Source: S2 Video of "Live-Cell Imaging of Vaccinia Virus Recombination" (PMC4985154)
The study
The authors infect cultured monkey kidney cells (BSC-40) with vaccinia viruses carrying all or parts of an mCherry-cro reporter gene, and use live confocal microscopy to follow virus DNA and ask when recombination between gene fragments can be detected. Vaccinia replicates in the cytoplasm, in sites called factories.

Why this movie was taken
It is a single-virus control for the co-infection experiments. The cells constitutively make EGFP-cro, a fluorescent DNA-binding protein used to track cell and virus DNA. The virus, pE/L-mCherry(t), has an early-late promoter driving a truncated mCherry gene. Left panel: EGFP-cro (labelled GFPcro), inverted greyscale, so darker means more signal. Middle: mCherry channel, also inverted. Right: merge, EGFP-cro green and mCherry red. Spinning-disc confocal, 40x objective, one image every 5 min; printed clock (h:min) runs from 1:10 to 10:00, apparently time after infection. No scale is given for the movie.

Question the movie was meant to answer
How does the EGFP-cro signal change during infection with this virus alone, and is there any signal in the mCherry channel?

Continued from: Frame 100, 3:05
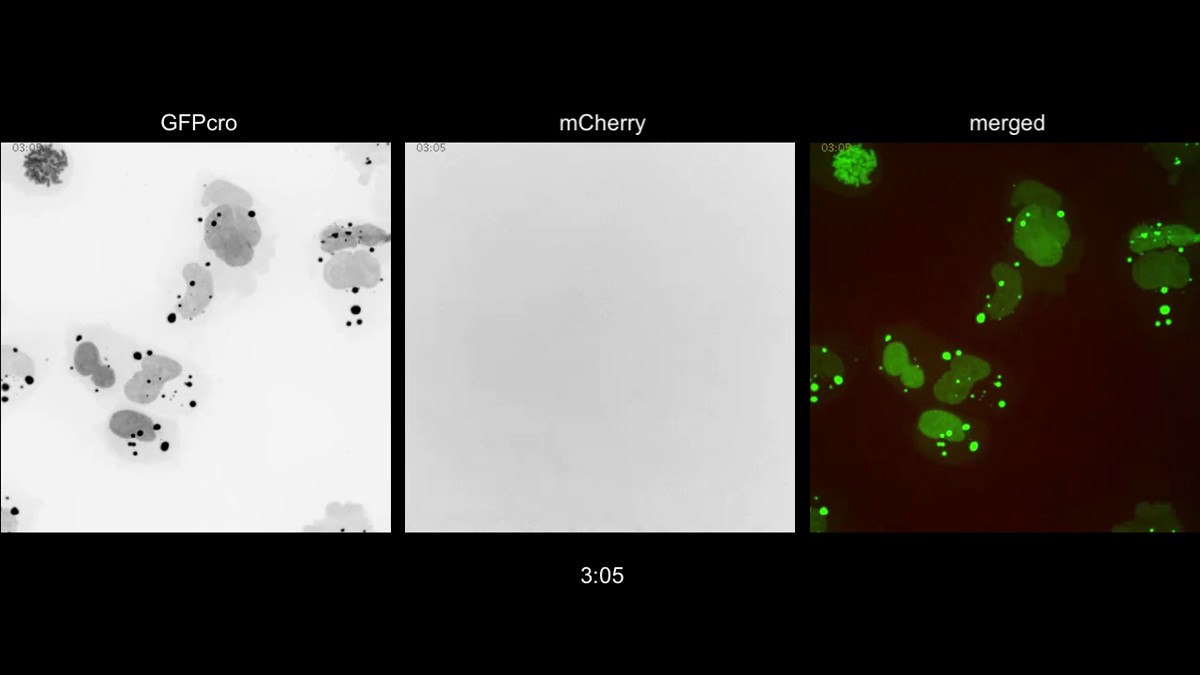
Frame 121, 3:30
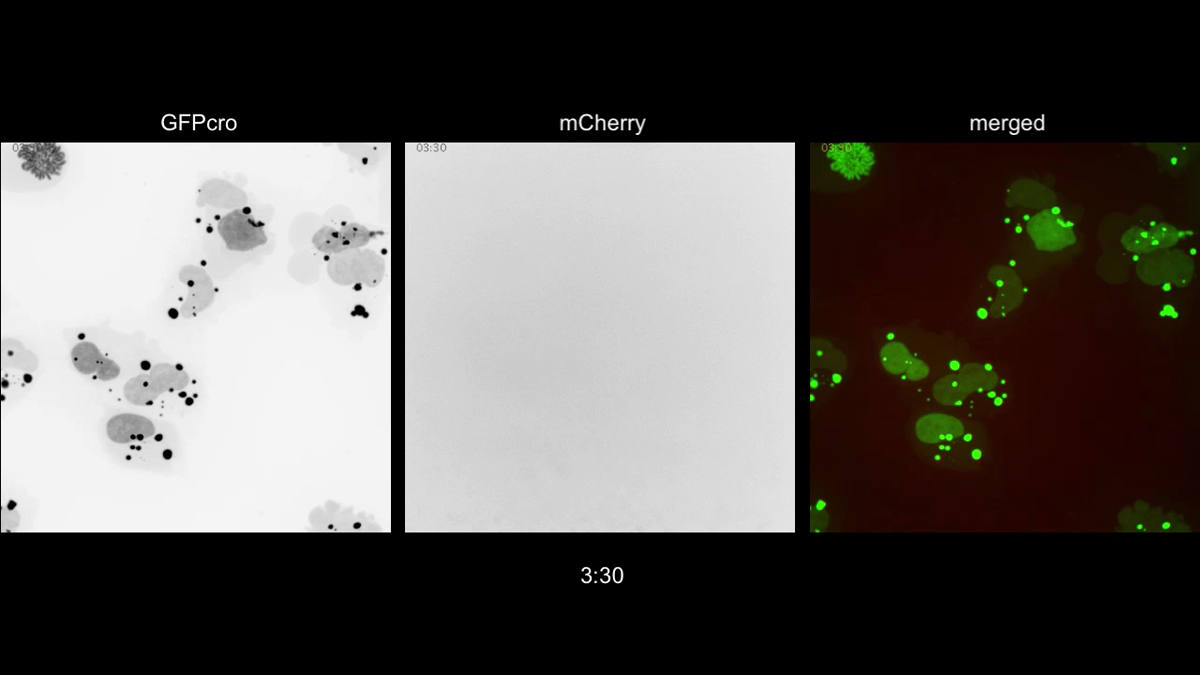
Separately started factories now meet. Beneath the right-hand group, one small EGFP-cro focus joins the larger one by 3:25 and a second joins by 3:30, leaving a three-lobed cluster. This is stronger evidence for contact than the earlier ambiguous cases, but the persistent lobes suggest the viral DNA has not fully mixed. In the long-nucleus cell, the remaining points also gather into fewer, larger foci, while its two upper ones move apart, so proximity alone does not ensure fusion. The lower-right cell's few points grow into dense foci by 3:15, again a later start.

Contractility intensifies. The large upper nucleus shrinks sharply in outline by 3:15 and darkens, as large smooth blebs swell and retract around it. Cortical tension is probably rounding the cell and compacting its nucleus. As it draws away, the foci that overlay it stay beside the pale neighbouring nucleus, so they most likely belong to that cell, and the large upper cell itself has no clear factory. A knob on the large nucleus's edge becomes dense with EGFP-cro from 3:10 and stretches into a streak, probably pinched host chromatin, though a squeezed factory is possible. The right-hand group blebs too.

The upper-left chromosomes remain a rosette without separating, supporting mitotic delay. mCherry stays blank even where factories join, as expected with no complementary fragment to recombine with.

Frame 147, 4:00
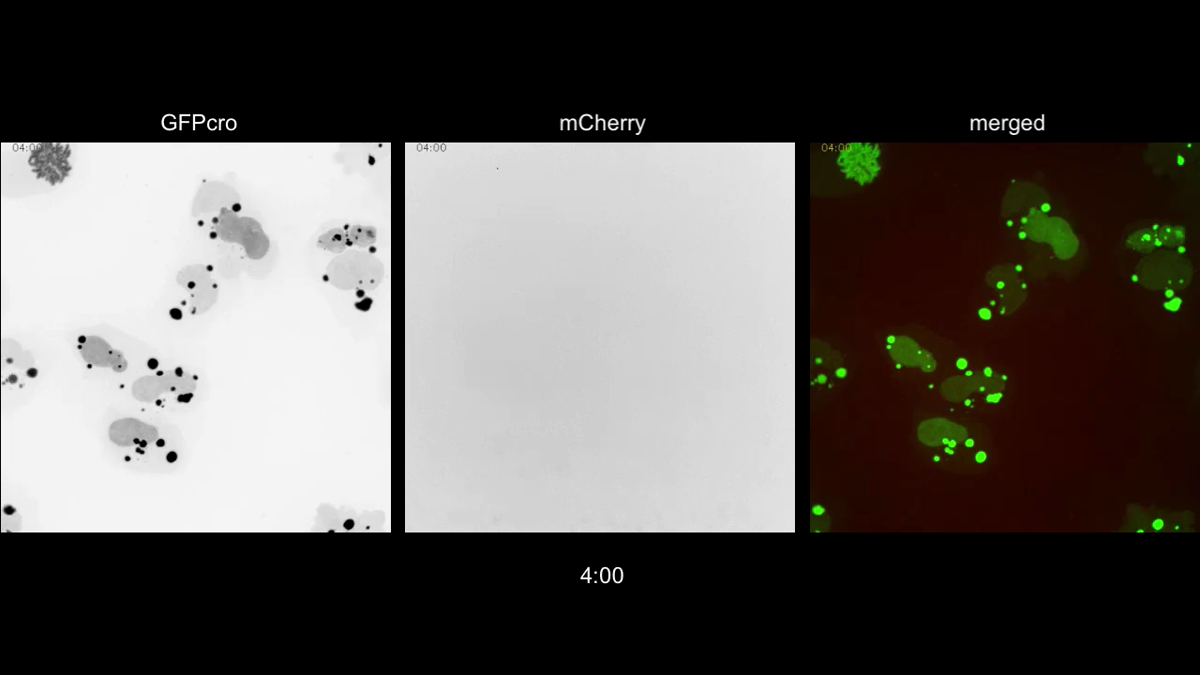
Viral factories now grow and coalesce more than new ones appear. In the long-nucleus cell, three neighbouring EGFP-cro foci close up by 3:40 and then form one lobed mass. Beneath the right-hand group, the three-part cluster compacts further. Its persistent lobes suggest that boundaries between separately copied viral DNA outlast contact. Faint points appear below the large upper nucleus by 4:00, perhaps a late start in that cell.

Several infected nuclei pale, notably the darkest and long ones, while the upper-left mitotic chromosomes, with no visible factory nearby, stay dark. This fits expanding viral DNA drawing reporter from host chromatin better than uniform bleaching, though flattening or focus could contribute. Some left-edge foci, among the first to form, also pale and blur, perhaps by leaving the focal plane.

The large upper cell extrudes a broad bleb around 3:40 that largely retracts by 3:55, and its nucleus stretches into a waisted shape, consistent with cortical contraction. The dense streak on that nucleus relaxes by 3:40 into a pale knob attached to it, which supports pinched chromatin over a squeezed factory.

The chromosomes have not separated after about 105 minutes. mCherry stays blank apart from one isolated speck at 4:00, away from any factory.

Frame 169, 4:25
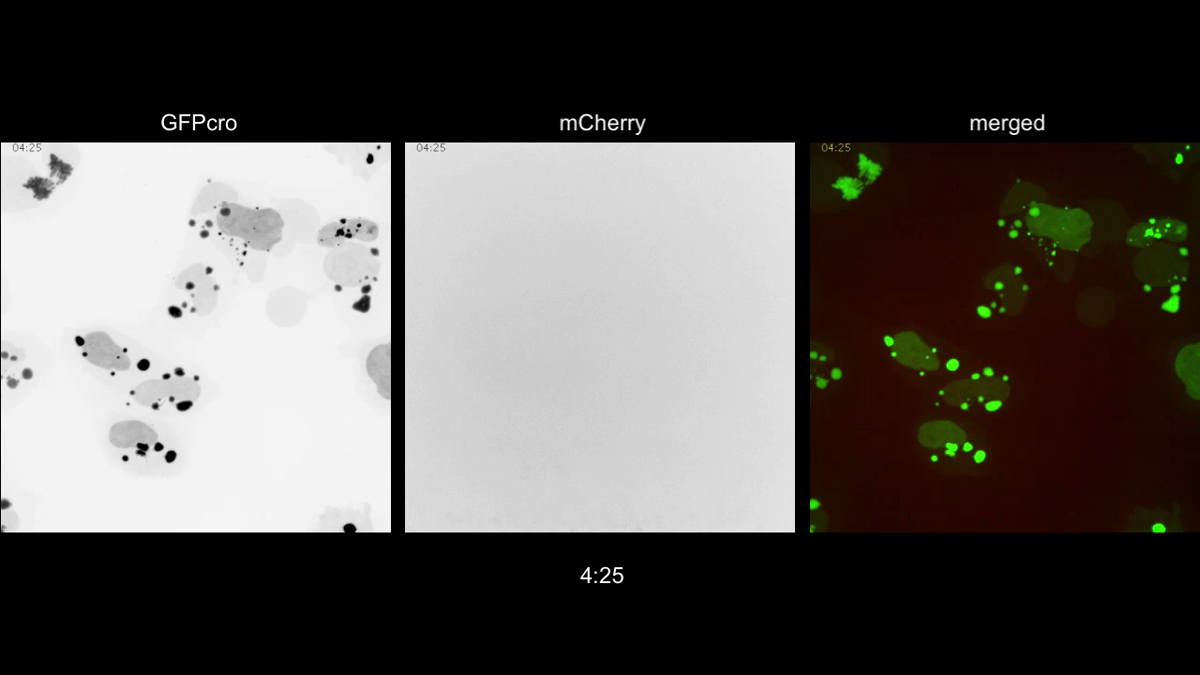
The mitotic host cell finally separates its chromosomes, so the delay, about two hours since condensation, was not a permanent arrest. Its rosette tightens by 4:15, opens a gap crossed by chromatin threads at 4:20 and forms two ragged masses by 4:25. This is probably anaphase, but with no plate seen side-on beforehand, missegregation or cohesion fatigue (sister chromatids pulled apart during prolonged delay) remains possible.

Viral replication also starts late in the large upper cell: the faint EGFP-cro points below its nucleus multiply and darken from 4:05, so new sites still arise while older ones coalesce. In the long-nucleus cell, the lobed mass smooths into an oval, and two foci at the left dark nucleus's tip join by 4:05 and stay joined. Factory boundaries can therefore fade after contact, though this does not show that genomes mix.

The large nucleus loses its waist and spreads broadly while blebs continue. A nucleus enters at the right edge with no factory in view, though much of its cell is still cut off.

mCherry stays blank. The isolated 4:00 speck vanishes, so it was probably noise.

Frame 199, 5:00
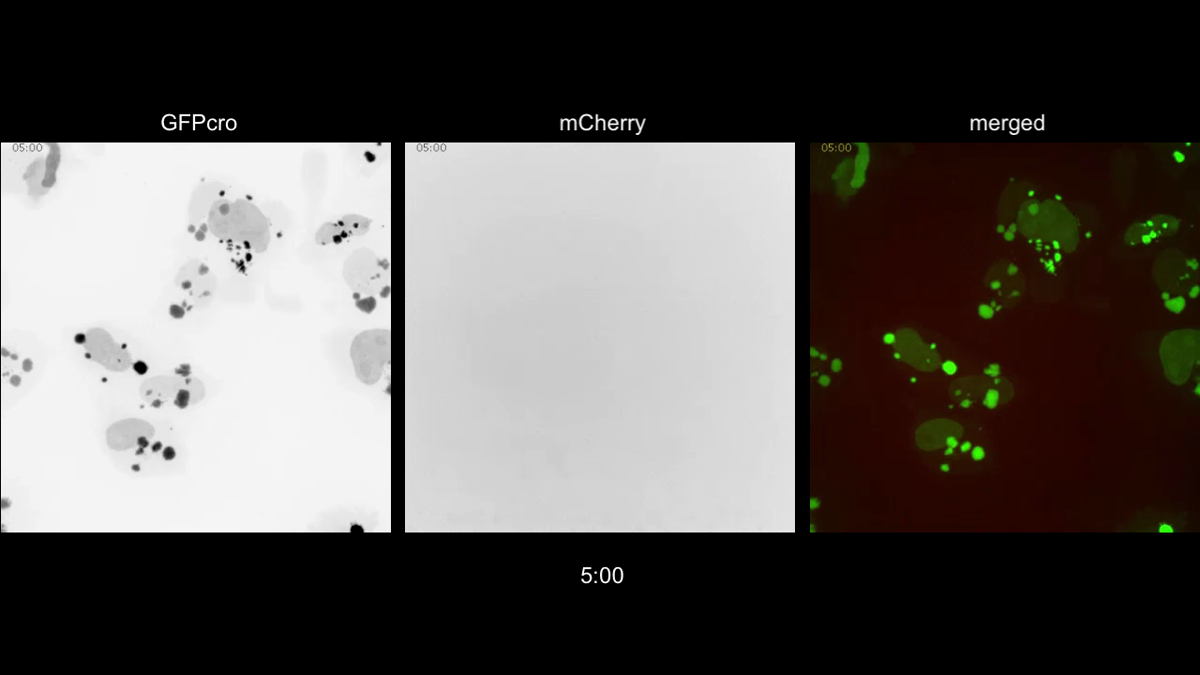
Older viral factories now change character: rather than just growing, they loosen and pale. In the long-nucleus cell, the oval mass that had smoothed by 4:25 turns lobed and ragged by 4:55, and its upper foci fragment in outline. Central-cell factories also fade, while those at the left dark nucleus stay dense. In other work, factories become irregular as late genes are expressed and virions assemble, so this probably marks that transition. EGFP-cro loss could reflect more open or packaged DNA, but dilution or focus could contribute.

The large upper cell is still at an earlier stage. Its late foci darken, multiply and crowd together below the nucleus, while it keeps blebbing.

The mitotic cell exits division: its ragged chromosomes smooth by 4:30, then remain as unequal, lobed masses pressed together, probably decondensing nuclei. No clear daughter separation follows, so failed cytokinesis or abnormal exit is possible, weakening my reading of ordinary anaphase.

mCherry stays blank despite mature factories, now a stronger test of the truncated gene.

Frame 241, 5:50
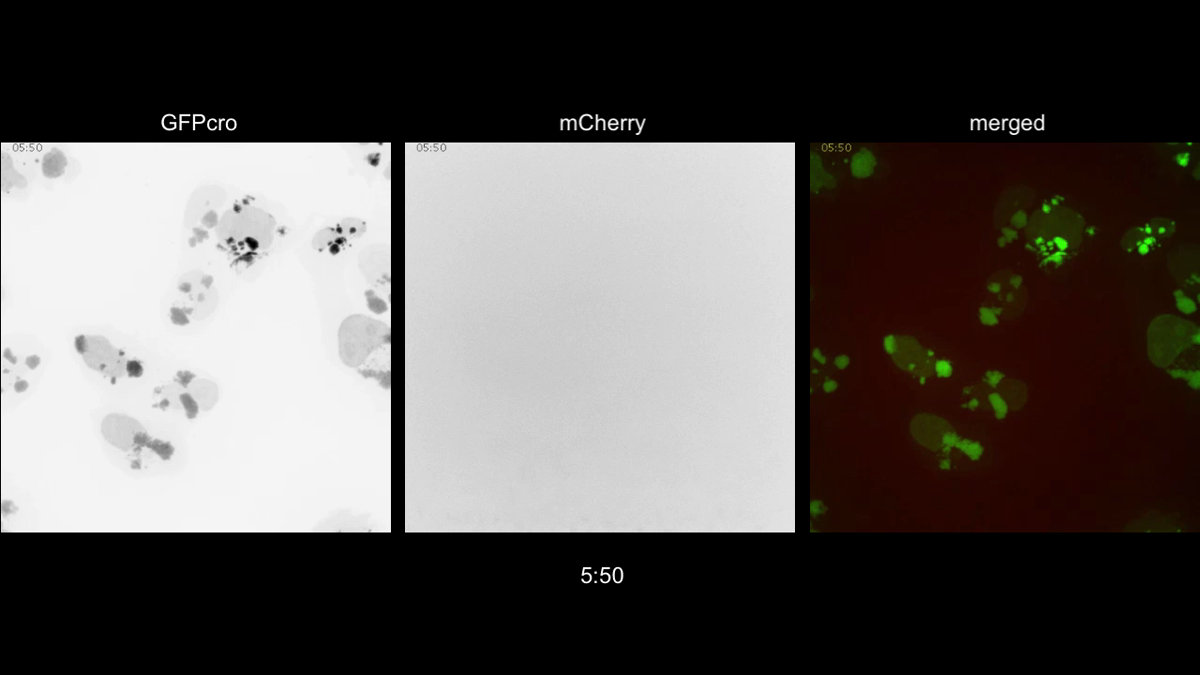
The loosening of viral factories now spreads to cells that still held dense ones at 5:00. At the left dark nucleus, the two round polar factories pale, swell and turn ragged by 5:40 to 5:50. The large upper cell's later-starting factories stay dark, so uniform bleaching cannot explain this. Factory age probably contributes, as late expression and virion assembly open or package the viral DNA. Age is not the whole story, because the large upper cell's small right-hand neighbour has carried foci since about 2:45 and they too stay dense.

Loosening and contact can coincide: the darkest-nucleus cell's row of separate foci closes by about 5:30 into one lobed, pale mass. In the large upper cell, some foci below the nucleus crowd into a bigger one, while ragged strands spread from the cluster and the foci above it fray by 5:40, so it too is beginning the change.

As the right-edge nucleus moves further into view, a mottled EGFP-cro crescent shows beside it from about 5:00, probably factories in its cytoplasm, though a neighbour could own them.

The post-mitotic masses separate at 5:05, supporting two nuclei, and one keeps reshaping. Small EGFP-cro points appear near it from about 5:40, possibly new viral DNA. mCherry stays blank.

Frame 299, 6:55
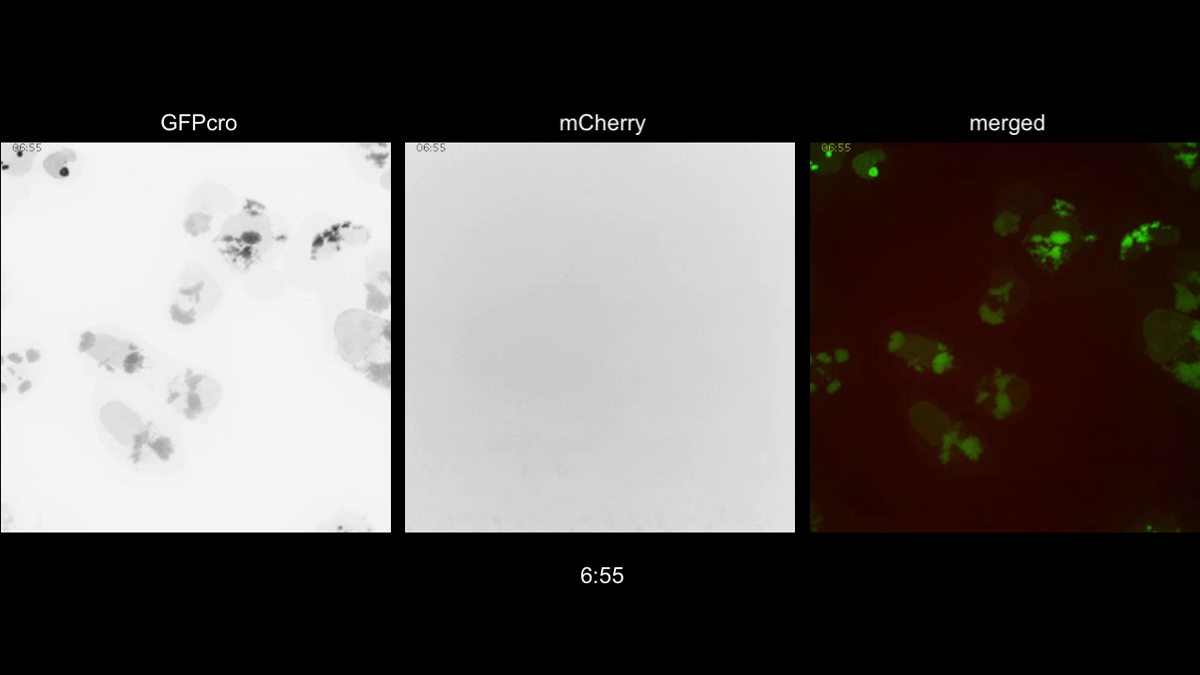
Older factories keep opening up while much later replication begins elsewhere. In the large upper cell, dense factories pale, swell and fray by 6:55, so even these late starters loosen. In its small neighbour to the right, whose factories date from about 2:45 yet stay denser than others of that age, round foci draw into a ragged chain along the nucleus between 6:20 and 6:35, perhaps pulled along by cell-shape change.

Contact continues too: the central cell's upper foci join into a branched mass by about 6:35, and the two pale factories of the cell left of the large upper cell become one. The oldest masses and their nuclei are now faint. Virion packaging, host shutoff limiting new EGFP-cro, and bleaching could all contribute.

In the upper-left corner, where the mitotic cell exited division, the points seen from about 5:40 grow into compact EGFP-cro foci by 6:10 and darken, one beside or over a nucleus. These are probably new factories, delayed by mitosis or seeded by later infection; the movie cannot distinguish them.

mCherry remains blank across factories of all ages.

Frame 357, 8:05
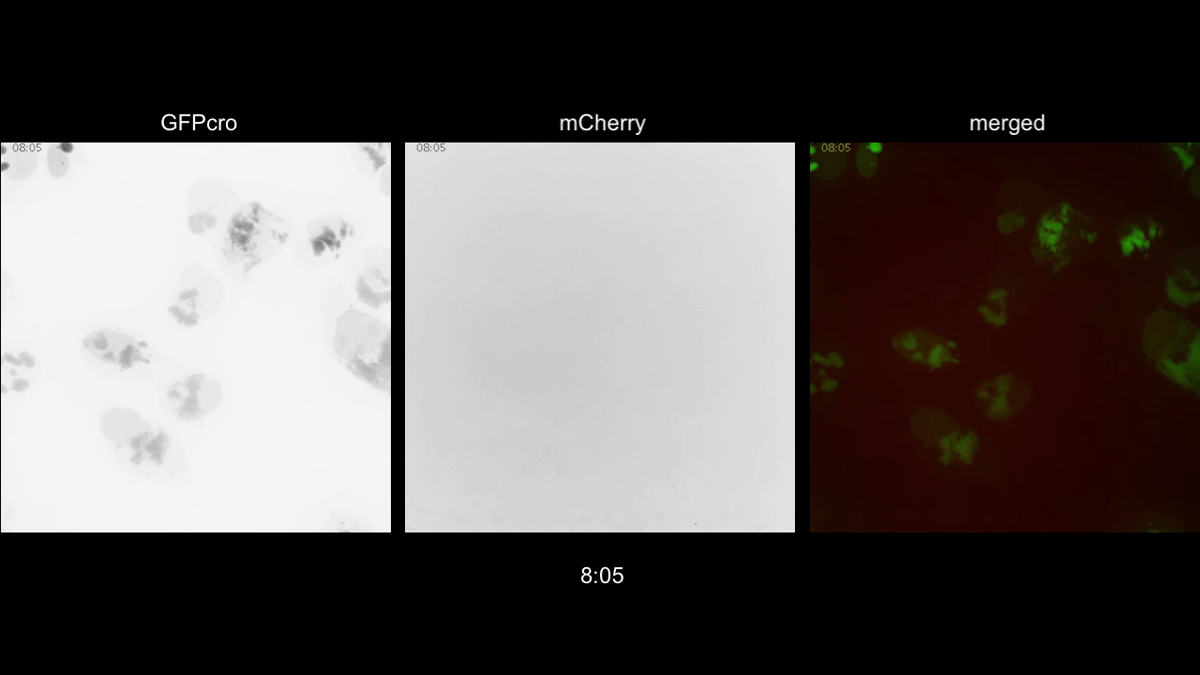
The densest remaining factories are now breaking open as the oldest ones did. In the large upper cell, the late-starting dense bodies fray by about 7:30 into a pale, mesh-like network threaded with gaps. In its small right-hand neighbour, the chain first gathers into fewer, larger clumps by 7:30, then turns lobed and ragged. That cell's factories began about as early as the central cell's but loosened roughly two hours later, so time since replication began is not the only control; cell state, number of genomes or reporter level may matter. The gaps are probably where late proteins and assembling virions displace DNA, but EGFP-cro cannot show virions. The central cell's branched mass curls around a clear space in the same way. The left-edge factories pale but stay largely discrete, so age does not dictate merging.

In the upper-left cell, the round focus at one nucleus's edge separates from it by 7:20 and stays dense and compact, confirming a cytoplasmic body and fitting a young factory. Cell or nuclear movement carries it to the field edge by 8:05, where it begins to pale.

mCherry shows only isolated, transient specks away from factories, so the truncated gene still yields no detectable fluorescence.

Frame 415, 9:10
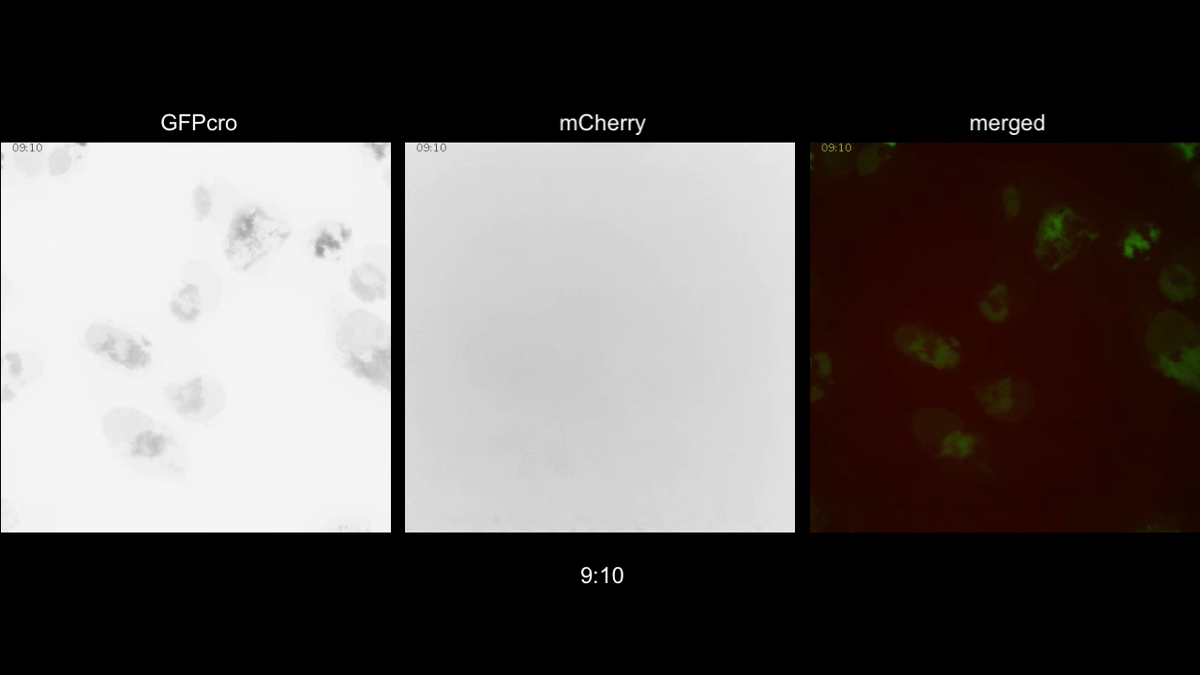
The factories are now mostly in a late, open state, and their viral DNA is spreading rather than gathering into dense bodies. In the left dark nucleus's cell, the last round polar factory loses its outline by 8:35, then joins the ragged mass at the other end in a patchy band. The large upper cell's network thins into finer strands, while the central cell's curved mass becomes a nearly closed ring around a clear space. Late proteins and assembling virions probably occupy these gaps. The left-edge factories, which I called discrete, now partly coalesce, though some lie cut off at the edge.

EGFP-cro fades across most factories and nuclei, so host shutoff of reporter synthesis or bleaching probably adds to age-related opening. The large upper cell's small right-hand neighbour keeps denser clumps. The upper-left focus, dense and round at 7:30, pales steadily and turns ragged by about 8:40, so even this youngest factory loosens within about three hours of appearing, sooner than the small neighbour's did. It is repeatedly clipped by the field edge, so its late size is uncertain.

mCherry remains blank apart from a transient speck, despite hours of late-stage infection.

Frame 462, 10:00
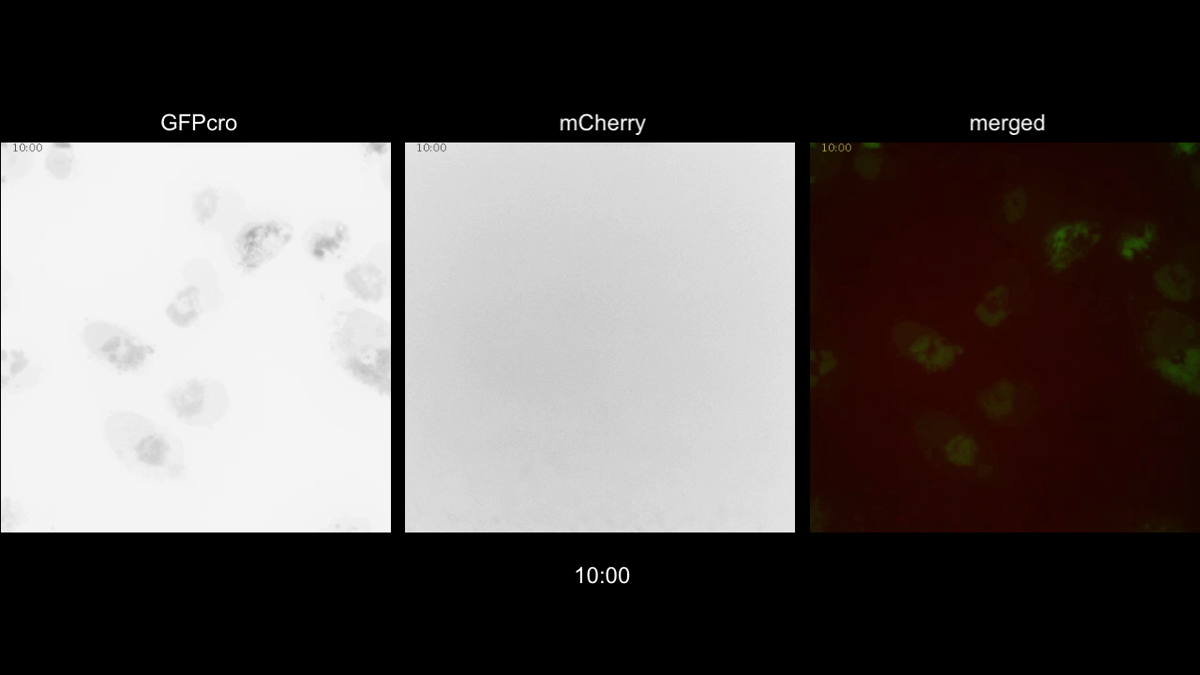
The infection ends with viral DNA in open, late-stage factories, and most cells now change slowly. The central cell's factory stays a ring around a clear space, and a loose fragment beside the left dark nucleus closes up to the main mass by 9:55. The large upper cell still remodels: its broad network draws into a narrower, granular wedge from about 9:25 to 9:35 and stays so, so the spreading I described at 9:10 was not one-way. Cell contraction probably gathers the factory, though rotation or focus could contribute. The darkest-nucleus cell's factory also rounds into a compact patch. The small neighbour's dense clumps pale and fray, joining the late pattern.

Nuclei and most factories fade further, fitting exhausted reporter supply, DNA packaging or bleaching.

Across the movie, EGFP-cro goes from purely nuclear to cytoplasmic foci that grow, meet and open. mCherry shows specks at 9:40 and 9:45, like the few earlier ones brief and away from factories. One truncated gene, even in abundant viral DNA, gives no detectable fluorescence, so sustained mCherry in co-infections would require more than replication of this virus.

